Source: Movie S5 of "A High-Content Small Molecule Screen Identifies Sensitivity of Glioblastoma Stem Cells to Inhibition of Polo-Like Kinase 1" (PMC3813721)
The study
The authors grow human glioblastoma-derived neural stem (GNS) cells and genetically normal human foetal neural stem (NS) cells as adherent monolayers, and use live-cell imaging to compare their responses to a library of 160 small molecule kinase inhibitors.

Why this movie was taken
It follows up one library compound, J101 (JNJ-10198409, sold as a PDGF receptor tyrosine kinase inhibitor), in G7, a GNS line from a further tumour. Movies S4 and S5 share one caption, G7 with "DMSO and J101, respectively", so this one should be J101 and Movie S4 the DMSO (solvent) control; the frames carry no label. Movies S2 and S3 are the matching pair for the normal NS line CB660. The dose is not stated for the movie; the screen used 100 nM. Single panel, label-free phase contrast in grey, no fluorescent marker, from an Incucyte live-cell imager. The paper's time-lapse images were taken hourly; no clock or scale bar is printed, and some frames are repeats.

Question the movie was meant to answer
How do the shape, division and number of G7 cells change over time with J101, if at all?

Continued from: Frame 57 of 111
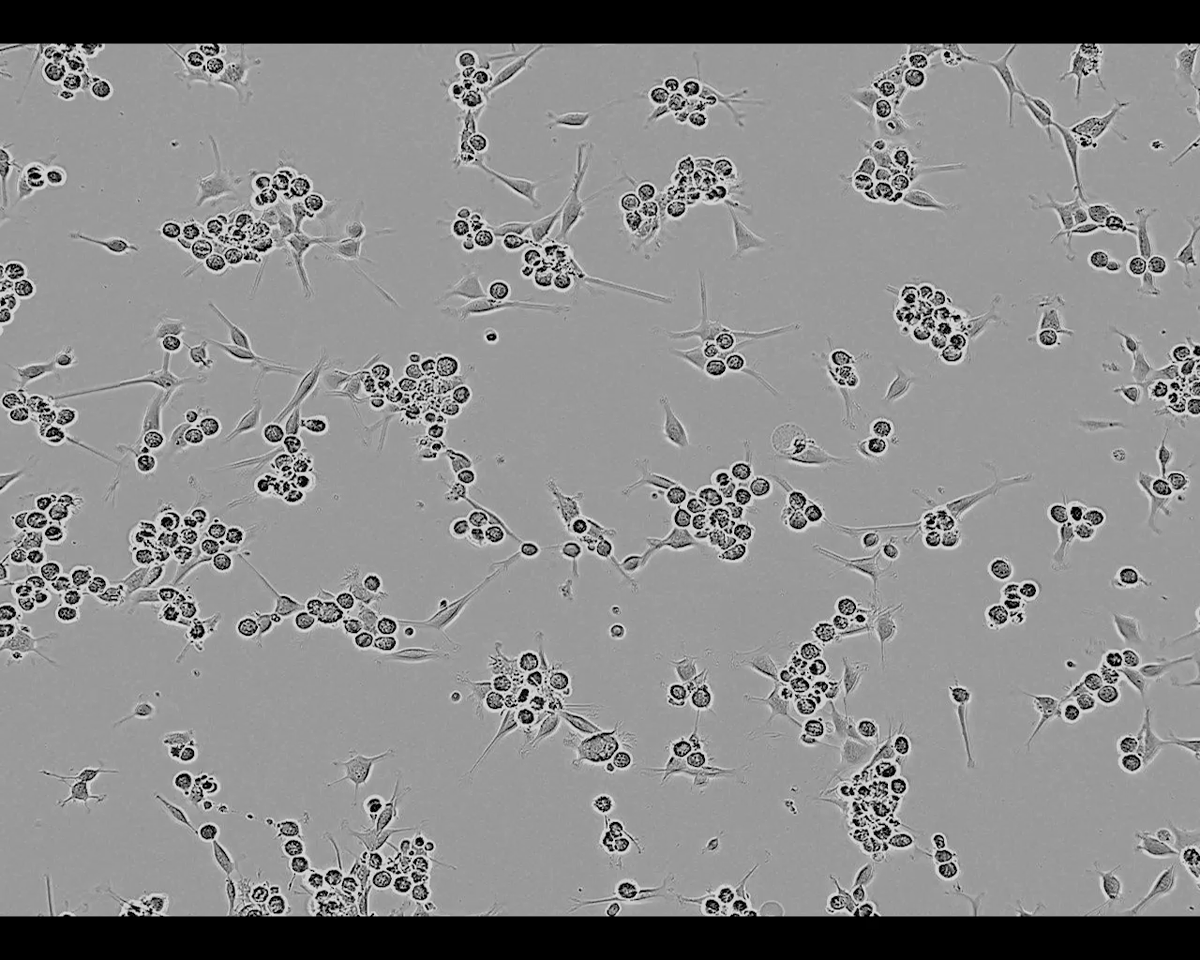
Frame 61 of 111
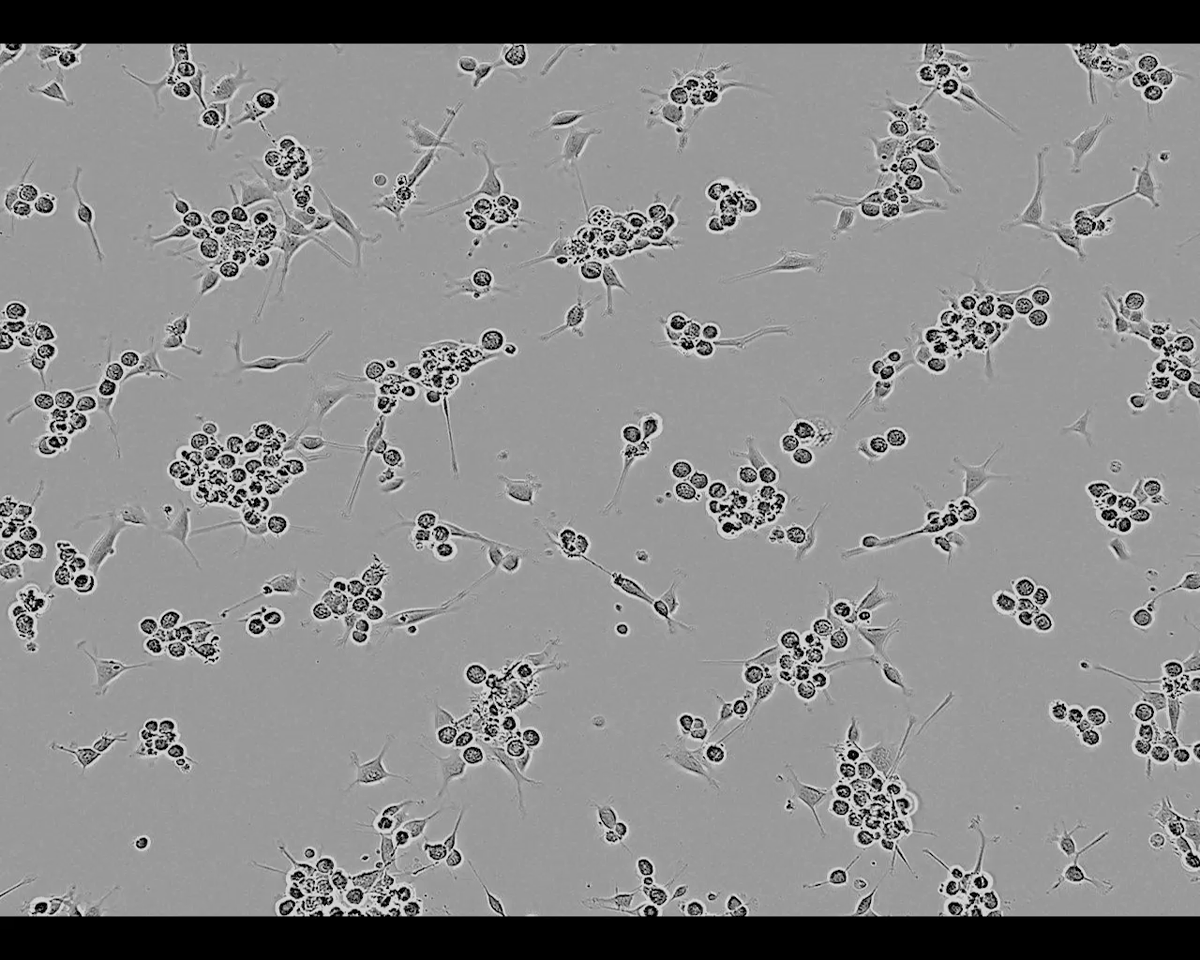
G7 cells show no sign of leaving the round state, and their clumps now grow mainly by fusing with each other rather than by adding new cells, as the number of spheres holds near 230. On the left side of the culture, the mass described earlier shifts toward a neighbouring tight group. By frame 59 the two almost touch, with flat cells spread between them, and by frame 61 they form one compact mass of roughly thirty spheres, while the places they came from are bare. Flat cells probably pull the groups together, and cell-cell adhesion then rounds up the mass, so this is not evidence of proliferation.

The balloon beside a flat cell is still visible, though fainter, at frame 59. By frame 61 only a frothy patch lies near that site, against round cells, perhaps the same envelope shrunken again. This one cell's death is thus drawn out over many images, while most spheres keep smooth, intact edges. The large granular cell is now embedded in its cluster beside a spiky fringe, which supports active attachment rather than failure.

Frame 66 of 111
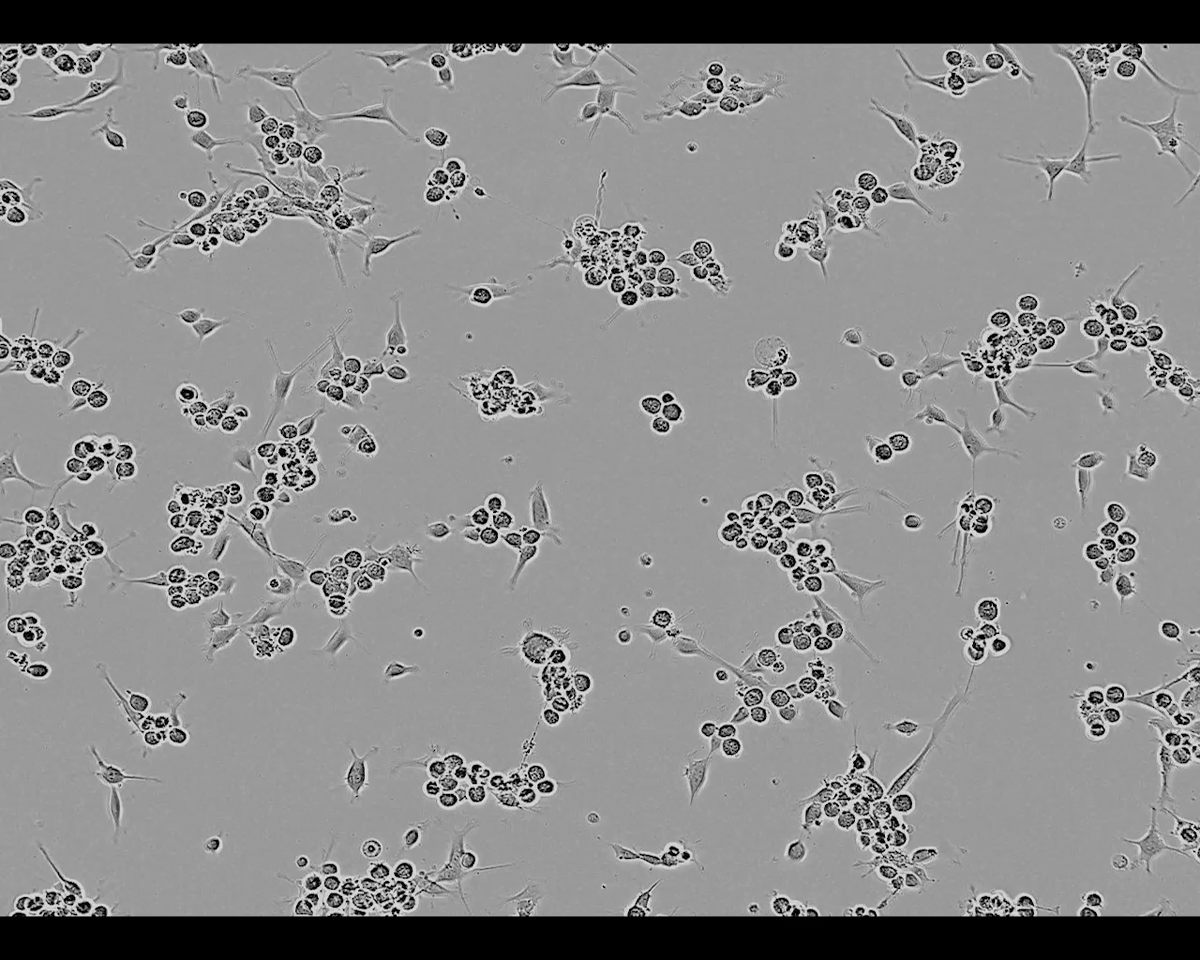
The G7 cells stay stalled in the round state, but their clumps prove reversible. The mass of about thirty spheres on the left stretches and splits into two lobes by frame 64, and by frame 66 these are separate groups with flat cells strung between and below them. The spread cells' traction can therefore pull groups apart as well as together. I overstated cell-cell adhesion as rounding up a stable mass: the bonds between spheres are probably weak. The cluster around the large granular cell also divides, leaving that cell rounded and fringed with fine spikes at the end of a chain, joined to the lower group by a thin, beaded strand, perhaps a stretched process.

Death stays slow. The frothy patch appears to persist at frame 64 as a small pale bulge on a group of three or four spheres right of centre, and by frame 66 that group carries a full pale balloon holding granules. This is probably the same dying cell swelling again rather than a new death. There is still no wave of re-spread daughters, so the scattering reflects movement of existing cells, not recovery of division.

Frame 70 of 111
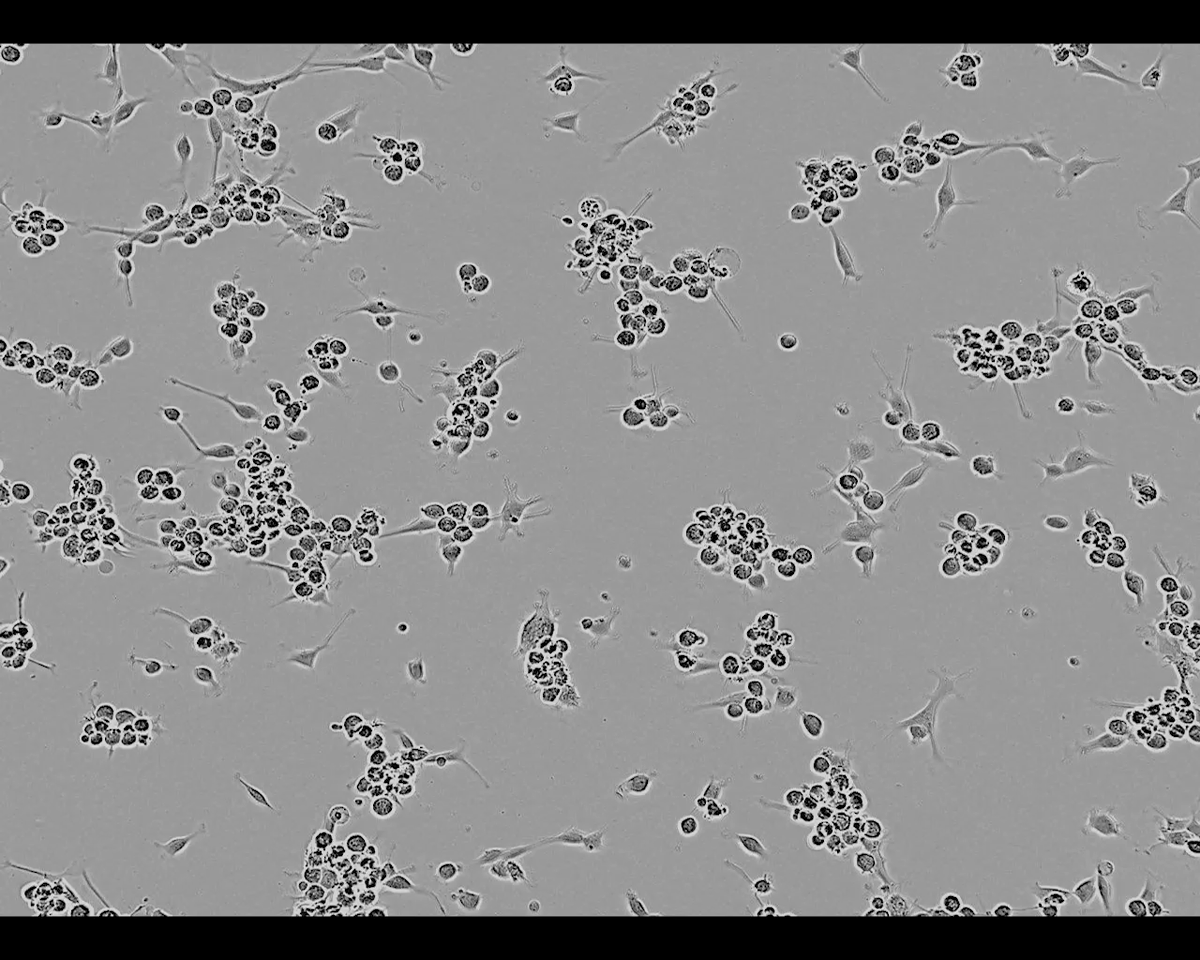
The G7 cells remain stalled in the round state, while the flat cells go on rearranging them, again by fusion. On the left side of the culture, separate groups at frame 66 are linked by chains of spheres and stretched flat cells at frame 68, then form one branched mass of roughly forty cells by frame 70. Repeated joining and splitting fits weak bonds between spheres and shifting traction from spread neighbours, so the larger mass is not evidence of growth.

The dying cell's balloon probably lasts through all these frames: its small group seems to move up and join the central cluster, and the balloon looks emptier by frame 70, as if contents are leaking from a failed membrane. Most spheres stay intact.

The large granular cell lengthens and flattens along its cluster, having lost the strand to the lower group. Its repeated rounding and re-spreading argues against a fixed mitotic arrest in that cell. Elsewhere, there is still no wave of re-spread daughters.

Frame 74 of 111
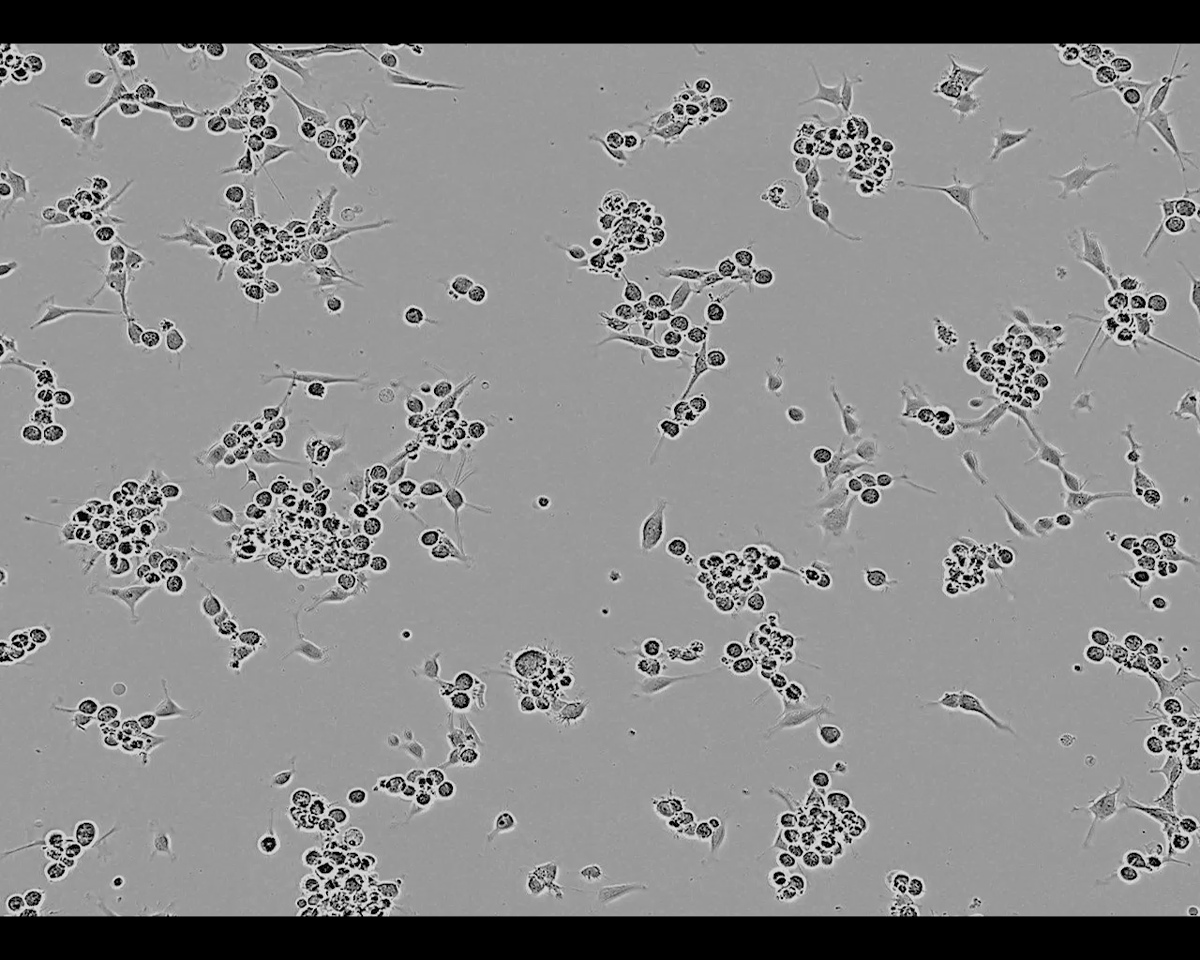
The G7 cells remain mostly in the stalled round state, while the spread cells keep remodelling their clumps in opposite directions at once. On the left side of the culture, the branched mass draws in its arms and is a dense, rounded aggregate by frame 74. Above it, a chain contracts into a star with flat cells radiating outward, probably anchoring and pulling it. The central cluster instead divides: its upper part tightens into a ball, while its lower part is drawn into a loose string joining a formerly separate group below. Again, larger clumps are not evidence of growth.

Several spindle-shaped cells now lie among the spheres of that string. They may be flat cells exposed as the cluster opened; a few spheres re-spreading is also possible, but no paired daughters are evident.

The large granular cell rounds up again by frame 72, further evidence that its shape changes are reversible. A balloon packed with granules sits beside the upper-right cluster at frame 74, either a newly dying cell or the earlier one displaced.

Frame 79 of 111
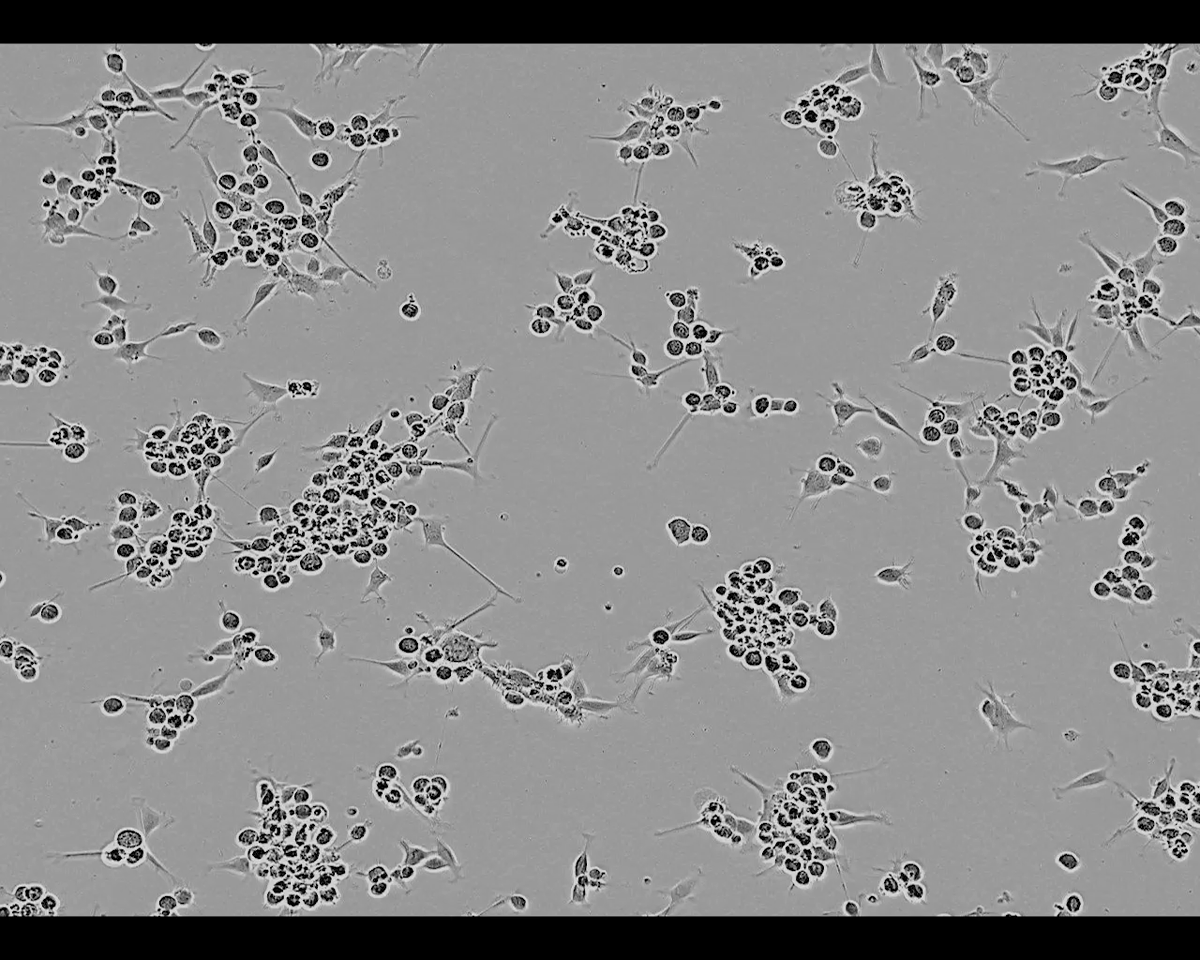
A G7 cell now rounds up in full view. In the open centre, a spindle-shaped flat cell beside a lone sphere at frame 74 has lost its processes by frame 76 and become a large, smooth, rounded body touching that sphere; it is still rounded at frame 79. The resulting pair is therefore two neighbours, not sister cells, and shows directly that flat cells still enter the round state. Rounding within one image fits mitotic entry, although its outline stays slightly angular, so detachment is not excluded.

The spread minority keeps redistributing the others. On the left side of the culture, the dense aggregate joins the group above and beside it by frame 76, and by frame 79 they form one elongated mass of perhaps sixty spheres. The neighbouring group instead parts into two clumps bridged by a single stretched flat cell, direct support for traction by spread cells.

The string below the central cluster breaks into small groups that stay mostly spherical, so the spindle-shaped cells there were more likely exposed flat cells than re-spreading ones. The large granular cell flattens by frame 76, then looks more compact as its former cluster stretches away. A pale balloon lies on a small group beside the large lower cluster by frame 79, while most spheres remain intact.

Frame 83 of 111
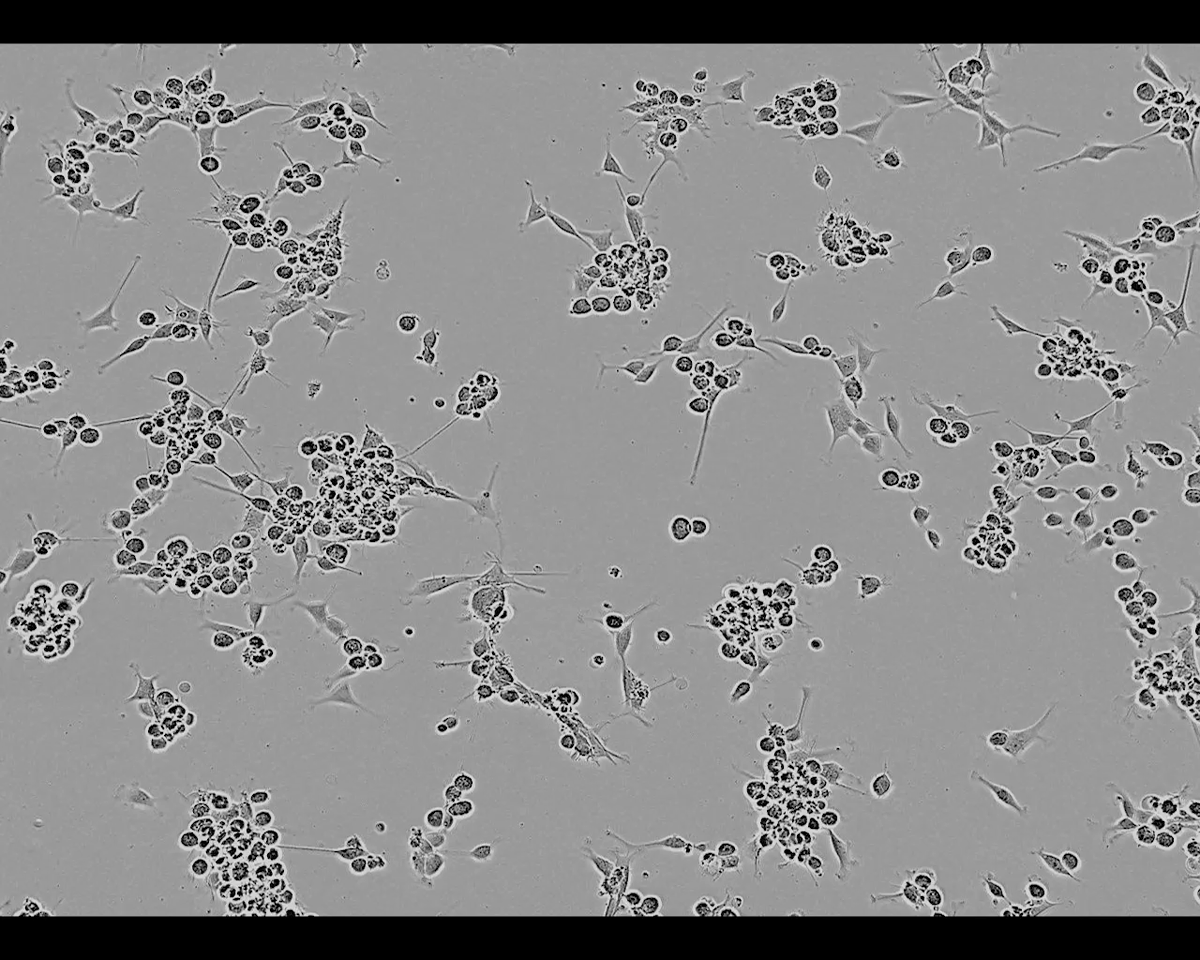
The G7 cells remain largely stalled in the round state, and an internal comparison now supports traction by flat cells. The isolated pair of round cells in the open centre, with no spread neighbour touching it, stays put throughout. Its larger member, a flat cell until frame 74, has now been rounded from frame 76 to frame 83 without dividing or re-spreading, already longer than the hour or two of a normal mitosis if images are hourly. The large left mass, which has flat cells along its edges, instead contracts into a rounded aggregate by frame 81, then regains a lower lobe by frame 83, while chains of stretched cells link it to the clump above.

More separate flat cells lie in the gaps between clumps, especially below this mass. Most were probably released as clumps shifted; a few could be round cells leaving mitosis, but none can be traced to a sphere.

The large granular cell is again compact by frame 83, stripped of most attached spheres and crossed by flat cells. The balloon beside the large lower cluster is gone by frame 81. The one on an upper clump, already there at frame 79, has shrunk away by frame 83, leaving a granular clump, so it marks a continuing death rather than a new one.

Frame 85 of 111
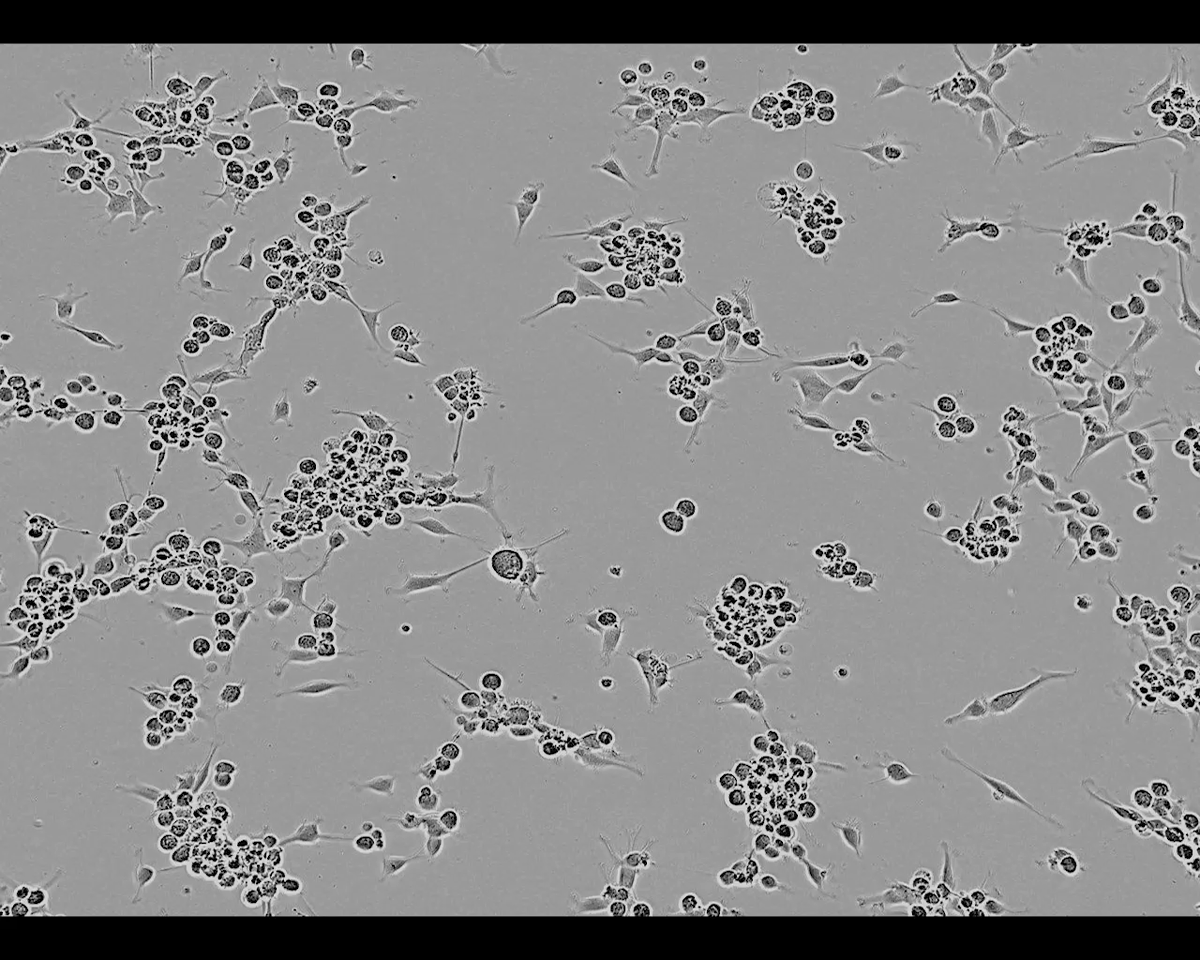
The G7 cells mostly remain round, but a few isolated ones hint that this state is not permanent for every cell. Right of the large lower cluster, a compact, spiked cell flattens and extends processes by frame 85. Farther right, a sphere beside a flat cell seems to be replaced by a small spread cell. These could be cells leaving mitosis without dividing, or contracted interphase cells regaining adhesion; no daughter pairs are evident. Another small, compact cell near the top apparently rounds up, so movement into that state continues too.

The large granular cell separates from its former chain and becomes a smooth, dark sphere about twice as wide as its neighbours, held between flat cells. It may now be entering mitosis, perhaps as a polyploid cell, but its earlier reversals make another temporary contraction equally plausible.

On the left, the lower group links with the edge cluster, while the isolated central pair stays undivided. A pale balloon on an upper-right clump suggests another death.

